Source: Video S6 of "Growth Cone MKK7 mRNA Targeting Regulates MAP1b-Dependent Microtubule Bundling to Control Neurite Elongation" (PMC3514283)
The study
The authors use N1E-115 mouse neuroblastoma cells, which grow neurites when serum-starved and replated on laminin, to study the kinase MKK7 (an activator of JNK) and the 3'-UTRs of its mRNA in neurite outgrowth.

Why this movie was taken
It is one of two films in which endogenous MKK7 is targeted by siRNA while siRNA-resistant, GFP-tagged human MKK7 is expressed from a plasmid. Three rows, labelled in the frames: top, control siRNA + GFP; middle, MKK7 siRNA + MKK7-GFP/3'-UTR1 (short 3'-UTR); bottom, MKK7 siRNA + MKK7-GFP/3'-UTR2 (long 3'-UTR). Left column: phase contrast. Right column: GFP of the same field in inverted contrast (dark = bright GFP), marking cells that express the plasmid; cells without GFP signal are also in the fields. GFP was acquired only every fifth frame. Live wide-field time-lapse; printed clock in hours:minutes, 00:00 to 23:00, about 10 min per frame (from the frame count). Scale bars 50 µm.

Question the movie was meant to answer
How do neurites behave over time in each of the three conditions, and in GFP-positive compared with GFP-negative cells?

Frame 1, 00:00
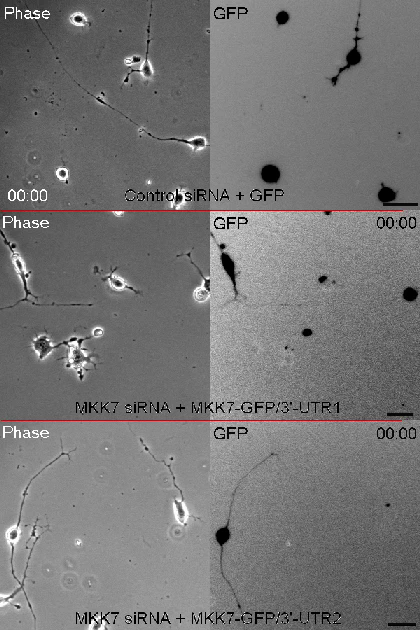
N1E-115 neuroblastoma cells differentiate when starved of serum on laminin: integrin adhesion and actin-driven growth cones pull the neurite forward, while bundled microtubules fill and stabilise the shaft behind. MKK7 phosphorylates and activates JNK, which in other neurons acts on microtubule-associated proteins. A 3'-UTR can determine where an mRNA is carried and translated, so the two rescue constructs, which supply GFP-tagged human MKK7 with a short or long 3'-UTR, ask whether the kinase's message, and not only its protein, matters for keeping neurites extended.

Outgrowth is already under way at time zero, so the film will mainly test how stable and dynamic these neurites are. Among controls, a GFP-negative cell carries a very long, thin neurite and a GFP-positive cell has a long process plus a short branched one, while other GFP-positive cells remain round. With UTR1, an elongated GFP-positive cell sends out a process that branches; two neighbouring GFP-negative cells bear many short, spiky protrusions. With UTR2, the GFP-positive cell extends two long, slender neurites, one ending in a splayed tip.

GFP-negative cells in the UTR2 field also have neurites, so probably knockdown is incomplete or does not block initiation. One frame cannot distinguish growth from retraction.

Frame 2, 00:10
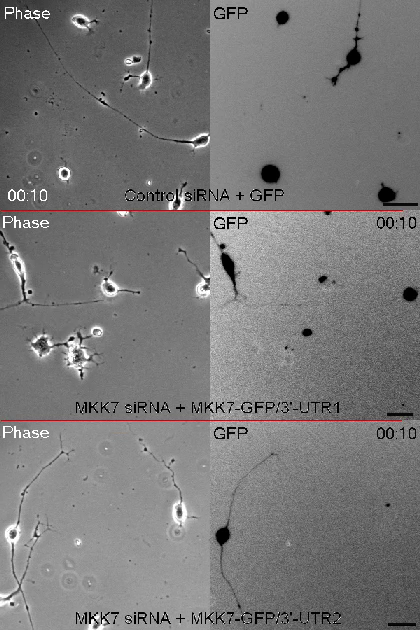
The UTR1-expressing neuron is actively lengthening one branch. Its neurite tip advances roughly 20 µm in 10 minutes along the laminin, while a small side twig near the branch point disappears. Probably the growth cone keeps gaining adhesion and microtubule support while weaker protrusions are withdrawn. The neighbouring cell shifts its soma toward this tip while the end of its opposite process holds its place, so that process is drawn out and now looks taut. Some of its protrusions on the leading side shorten. The two cells now meet or nearly meet, but phase contrast cannot show adhesion.

The two spiky GFP-negative cells keep reshaping their protrusions without forming a long neurite. In controls, a rounded GFP-positive cell elongates, so some are only starting to polarise. The UTR2 cell keeps both neurites largely unchanged, while a nearby splayed tip rearranges.

GFP was not re-acquired here, so it says nothing new about MKK7-GFP. Ten minutes cannot separate the constructs.

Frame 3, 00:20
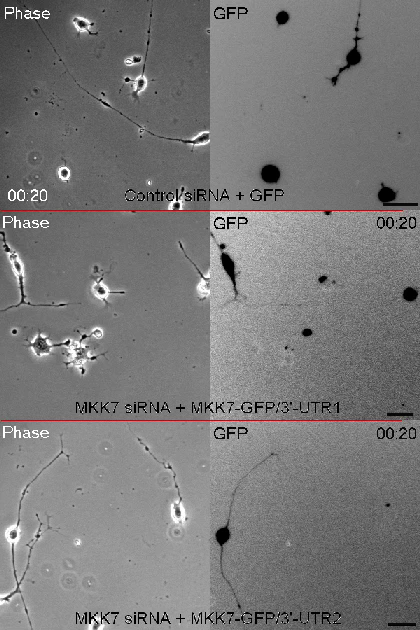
The UTR1-expressing neuron reverses course. The branch that had just been lengthening pulls back by about 45 µm in ten minutes, faster than it grew. A small swelling now sits well behind a hair-thin tip, as when actomyosin tension draws a weakly attached neurite back and leaves a membrane strand. Any contact with the neighbouring cell did not hold, so the earlier suggestion that this growth cone was gaining lasting support looks wrong. The meeting may have triggered collapse, or adhesion may simply have failed; phase contrast cannot say.

That neighbour moves further toward the retreating neurite. The far end of its taut process lets go and follows, and the process shortens while new fine protrusions appear elsewhere.

A GFP-positive control neuron shifts its soma and withdraws most of its short branch, yet keeps its long process, so retraction is not unique to UTR1. The UTR2-expressing cell holds both neurites, while a nearby GFP-negative cell loses a side twig and another's splayed tip reorganises into finer branches.

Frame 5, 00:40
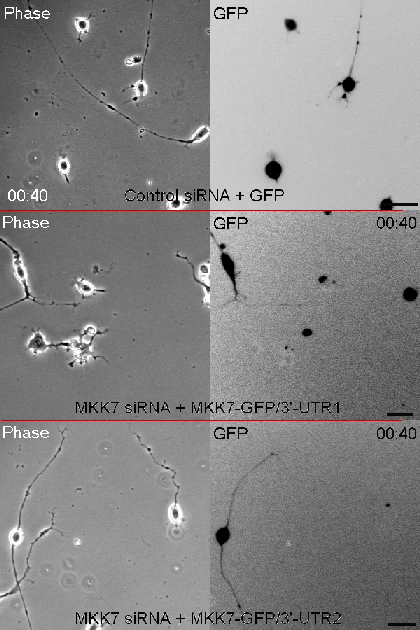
A UTR2-expressing neuron commits one of its neurite tips to a new direction: one twig of its small fork carries on about 20 µm while the other is lost, and both long neurites persist. This is probably one branch winning adhesion and microtubules over its sibling. Among controls, a round GFP-positive cell breaks symmetry and extends a short process.

The control neuron's re-acquired GFP image refines the last note: its soma has moved roughly 40 µm towards its short branch since the earlier GFP image, so the branch shortened at least partly because the cell body advanced into it. Thin processes now ring the soma, while the long process trails behind, still attached.

The UTR1-expressing neuron keeps its reduced branch as a thin strand with a mobile swelling, and the neighbour's soma approaches its tip again, mostly in the last ten minutes. At the edge of the same field, another cell's straight process bends, probably losing tension as the soma moves. That cell is probably GFP-negative, because the round body beside it accounts for the MKK7-GFP signal there. GFP was not refreshed for either rescue.

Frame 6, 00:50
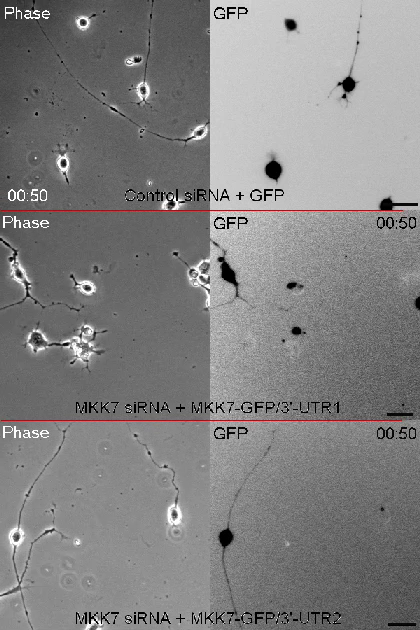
The UTR1-expressing neuron stabilises what its collapse left behind: the branch looks thicker again in phase and its tip regains roughly 10 µm, so the retraction was not terminal. In the re-acquired GFP image, signal fills the soma and short proximal forks, with a faint detached patch near the distal swelling. Some MKK7-GFP protein therefore remains far out, but the image says nothing about where its mRNA is.

The neighbour drops its trailing process and sends a short one from its leading side, probably reorganising its polarity. Small GFP bodies have moved with it, and another sits on one spiky cell. They do not fill these cells, so "GFP-negative" needs caution: they could be aggregates or attached debris.

The UTR2-expressing neuron has lengthened its upper neurite by some 40–50 µm since the previous GFP image and keeps MKK7-GFP along both neurites, so persistence there includes net growth. A GFP-positive control sprouts fine protrusions opposite its process.

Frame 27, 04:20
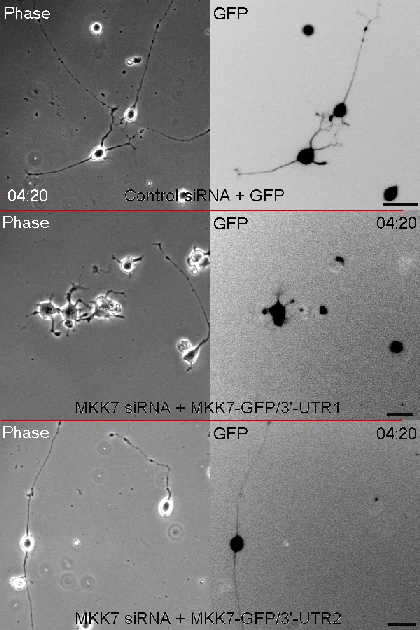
The constructs now begin to diverge. The UTR1-expressing neuron has migrated over 100 µm to join the two spiky cells and become stellate. In GFP it still trailed a process until its image was refreshed at 04:10, when only short stubs remained. The partial recovery I noted at 00:50 did not last; probably protrusion continues without durable shaft support. A neurite over 200 µm long in that field appears to belong to a GFP-negative cell, since the adjacent MKK7-GFP signal fits a round cell lying against it.

The UTR2-expressing neuron keeps both long neurites, now straighter, as if under sustained tension. A GFP-negative neighbour sends branches up alongside it, then loses its whole arbor between 04:00 and 04:10 and rounds up, suggesting detachment or acute contraction. Another GFP-negative cell keeps its neurite, so loss is not uniform.

Among controls, a GFP-positive cell has grown a neurite about 100 µm long plus branches reaching its GFP-positive neighbour, showing that sustained outgrowth is possible here.

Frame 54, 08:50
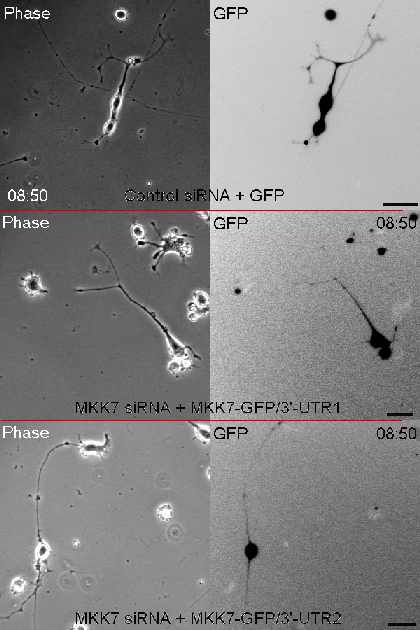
The UTR1-expressing neuron now weakens my 04:20 reading, because it has turned its short stubs into a long neurite. The stellate cell became bipolar by 06:40, left the spiky cells and crossed the field to the round GFP-positive cell, against which it has lain since about 08:10. Its shaft is roughly 150 µm long and ends in two branches; over the last 50 minutes one advances some 35 µm and straightens. UTR1 therefore does not prevent long outgrowth; its defect, if any, lies in how long neurites last.

Cells without detectable MKK7-GFP lose neurites abruptly. In the UTR1 field the neurite over 200 µm long disappears between 04:50 and 05:00, and its cell rounds up. In the UTR2 field the cell I had noted as keeping its neurite loses most of it at 05:10 and is round by 05:30. Such collapse is expected of weaker stability without rescue, although poor health could do the same. The spiky cells still extend only short protrusions.

The UTR2-expressing neuron keeps both neurites. Its upper one bows towards a cell that crawled into view at 08:20, probably because contact pulls it sideways or slackens it.

Control neurons remodel too: two GFP-positive somata lie end to end, the lower cell's 100 µm neurite is gone, and a thick shared-looking trunk extends actively growing branches. Neurite loss alone cannot diagnose MKK7 loss.

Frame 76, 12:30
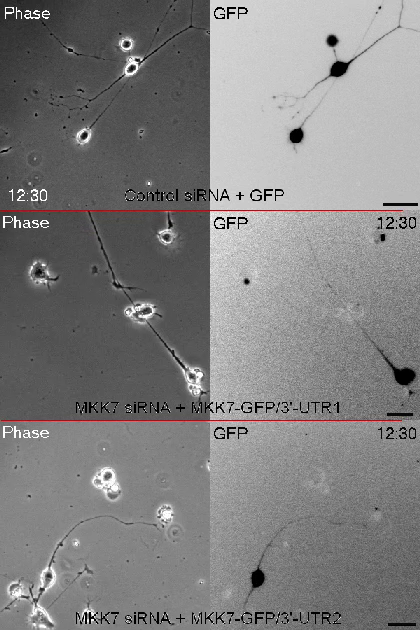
The UTR1-expressing neuron turns its branched process into a long, straight shaft, which now leaves the field more than 300 µm from the soma. MKK7-GFP follows much of it, fading distally. This weakens my 08:50 suggestion that UTR1 mainly limits how long neurites last. A second neurite tip, in view from about 10:20, advances roughly 90 µm after 10:50, first beside the shaft and then along it toward this soma, probably using it as a track, though its parent cell is out of view. A spiky GFP-negative cell crawls onto the shaft around 12:00 without breaking it and still makes only short protrusions.

The UTR2-expressing neuron keeps both neurites. Its upper one stayed joined to the crawling cell until about 10:40, when the cell let go and exposed a small forked tip. The cell then crawled down to the neuron's soma by about 11:00 and past it. The neurite stays curved after release, so contact alone does not maintain the bow, and its tip advances about 60 µm in the last half hour to a rounded cell. A GFP-negative neurite that passes beneath the neuron's soma has also grown to near 100 µm, so outgrowth there is not limited to the rescued cell.

The control somata separate by about 120 µm, with a thin neurite still spanning between them, as the upper soma advances into its own branch point.

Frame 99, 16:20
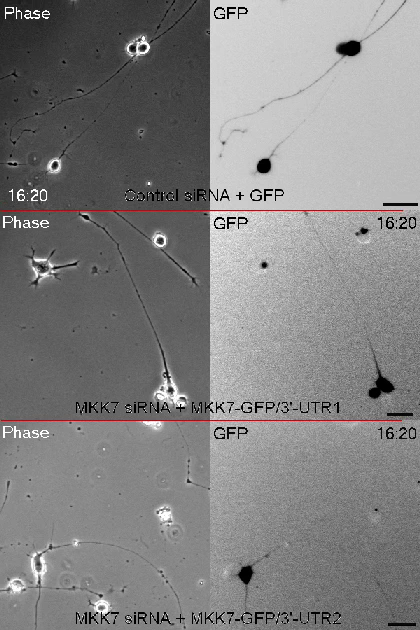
The UTR2-expressing neuron keeps adding length. Its upper neurite now arches past the rounded cell it had reached, to roughly 350 µm in view, so that contact was not a stop; its lower neurite also persists. MKK7-GFP is clear only proximally and barely traceable beyond, perhaps because the shaft has thinned or the signal is fading. The GFP-negative neurite beneath its soma persists too, with a mobile tip.

The UTR1-expressing neuron holds its long shaft, now bent, after the crawling cell has left it. The round GFP-positive cell that had been lying against its soma is apart at 15:20–15:30 and back by 15:40. A second neurite without detectable GFP, forked where it touched the shaft, comes free between 15:40 and 15:50 and straightens, over 200 µm long in view. Such a length weakens my 08:50 idea that missing rescue makes neurites less stable, unless knockdown is incomplete here or its unseen soma carries MKK7-GFP. The spiky cell still makes only short protrusions.

Control somata are now about 200 µm apart, still linked by a thin neurite, while the upper cell's fine terminal branches give way to one longer, hooked process. A round GFP-positive cell has come to rest against the upper soma.

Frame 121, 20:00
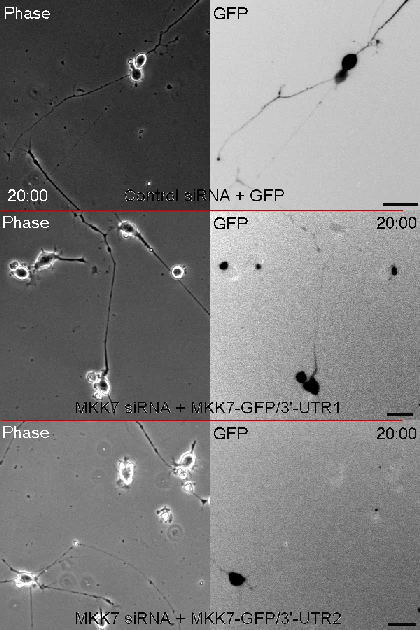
The UTR1-expressing neuron relocates its soma without losing its long neurite. The cell body, with the round GFP-positive cell still against it, has moved over 100 µm sideways while the shaft swings round and stays anchored distally, so the neurite tolerates being towed. In the last half hour fine protrusions on the side away from the shaft yield a short second process. The other long neurite in this field now leads back to a soma in view. That soma carries dim GFP, slightly above background, although its neurite shows none, so it may be weakly rescued and is poor evidence that knockdown alone permits long neurites.

The UTR2-expressing neuron keeps both neurites in phase. As its soma shifts, the upper one straightens up to a fixed kink, probably an adhesion point, and thins beyond it; MKK7-GFP is now obvious mainly in the soma. GFP-negative cells entering above crawl and separate with short protrusions, while the GFP-negative neurite beneath the neuron persists.

Control neurites still remodel: a GFP-positive side branch retracts to a stub by 19:40. Another neurite, in view from about 18:00 with dim GFP along it, advances about 50 µm in the last 30 minutes.

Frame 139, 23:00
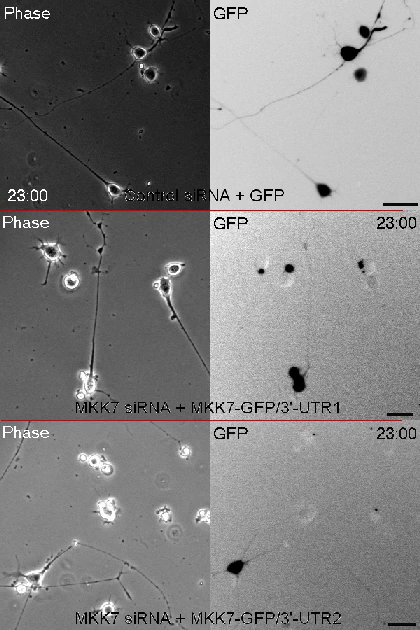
The UTR2-expressing neuron loses and rebuilds one of its long neurites. Between 20:20 and 20:30 the lower one, which had run out of the field, snaps back to a bulb-tipped stub of roughly 70 µm, leaving a thread behind as a weakly attached shaft would. The stub breaks up into fine branches from 21:00, and a thin shaft reaches the field edge again by 22:40–22:50. The upper neurite persists, still pivoting at its kink, and MKK7-GFP is detectable in its distal part again at 20:50 and 21:40. The neurite whose tip opens into a fork by 22:50 shows no MKK7-GFP and crosses beneath this soma from the GFP-negative side, so an unrescued-looking neurite is durable too. GFP-negative cells above stay rounded with short-lived protrusions, while a thick process among them thins to a thread after 22:30.

The UTR1-expressing neuron holds its shaft, with little distal MKK7-GFP, and grows a second process from 22:30. In the same field, the dimly GFP-positive soma advances along its long neurite, so less of it remains in view.

Among controls, a strongly GFP-positive soma has entered, trailing behind the long neurite seen at 20:00. The upper control soma separates from the round GFP-positive cell beside it and keeps its leftward neurite.

Each rescued neuron lost at least one neurite and kept another for hours; one followed neuron each cannot establish a UTR effect.

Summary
N1E-115 neurons extend neurites by growth-cone traction on laminin and keep them through adhesion and microtubule support. MKK7 activates JNK, which in other neurons phosphorylates microtubule-associated proteins; in mice JNK1 is needed to maintain some axons (PMC3307000).

Every condition showed growth, loss and soma migration. Control neurons gained neurites and branches by 04:20, lost one about 100 µm long by 08:50, then separated. The kymograph adds that one GFP-filled control shaft, probably a single neurite, crossed nearly the same place from about 10:40 to the end, so control neurites can also be durable.

The UTR1-expressing neuron lost a branch from 00:20 and was stellate by 04:20. The same cell became bipolar by 06:40 and had a 150 µm branched neurite by 08:50 and over 300 µm by 12:30, kept to 23:00.

The UTR2-expressing neuron kept its upper neurite throughout, about 350 µm in view by 16:20. Its lower neurite lasted until 20:20, collapsed by 20:30 and had regrown to the field edge by 22:50. GFP-negative cells ranged from round or spiky to long-neurited.

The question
The movie answers it partly. The UTR2 neuron's neurites were the steadiest for 20 hours, but one then collapsed. UTR1 began with retraction and short stubs (00:20–04:20) but later sustained a long shaft (12:30–23:00). Controls combined turnover with lasting neurites.

Three GFP-negative cells in the siRNA fields lost their neurites within about 10–30 minutes (UTR2 field 04:10 and 05:10–05:30, UTR1 field 05:00), consistent with MKK7 supporting maintenance. Yet a GFP-negative neurite in the UTR2 field lasted from about 12:00 to 23:00. The long neurite in the UTR1 field (15:50–23:00) led to a dimly GFP-positive soma, so it is not a clean unrescued case. The companion rescue film uses the same control field, so it adds no second control; its GFP-marked knockdown cells without rescue mostly stay round or carry short, changing processes. With one followed neuron per rescue, unknown knockdown per cell and sparse GFP frames, both rescues permit long neurites but a difference between the UTRs is not shown.

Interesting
1. Somata move while shafts stay anchored: UTR1 by 20:00, and the control in the kymograph. Distal adhesions may bear tension while the nucleus translocates; the bulb and trailing thread of the UTR2 neurite at 20:30 may show what happens when they fail. The movement is clear; the mechanism is a guess. Test: image paxillin and nuclei, cut shafts by laser to measure recoil, and inhibit myosin II.

2. MKK7-GFP is visible along both UTR2 neurites at 00:00, is obvious mainly near the soma by 19:10–20:00, and is detectable in the distal upper neurite again at 20:50–21:40, although that shaft persists throughout. Maintenance may need little distal kinase, or local supply may vary. Confidence is low, since thinning, thickening or weak signal could explain it. Test: ratio to a volume marker, live mRNA imaging and a JNK activity reporter.

3. Within one siRNA field, a spiky cell without GFP filling it made only short protrusions while another with dim GFP carried a long neurite (20:00, 23:00). A small dose of rescue, residual MKK7 or differentiation state may set this. The difference is clear, its cause uncertain. Test: track cells, then stain each for MKK7 and phospho-JNK and relate neurite lifetime to MKK7-GFP level.

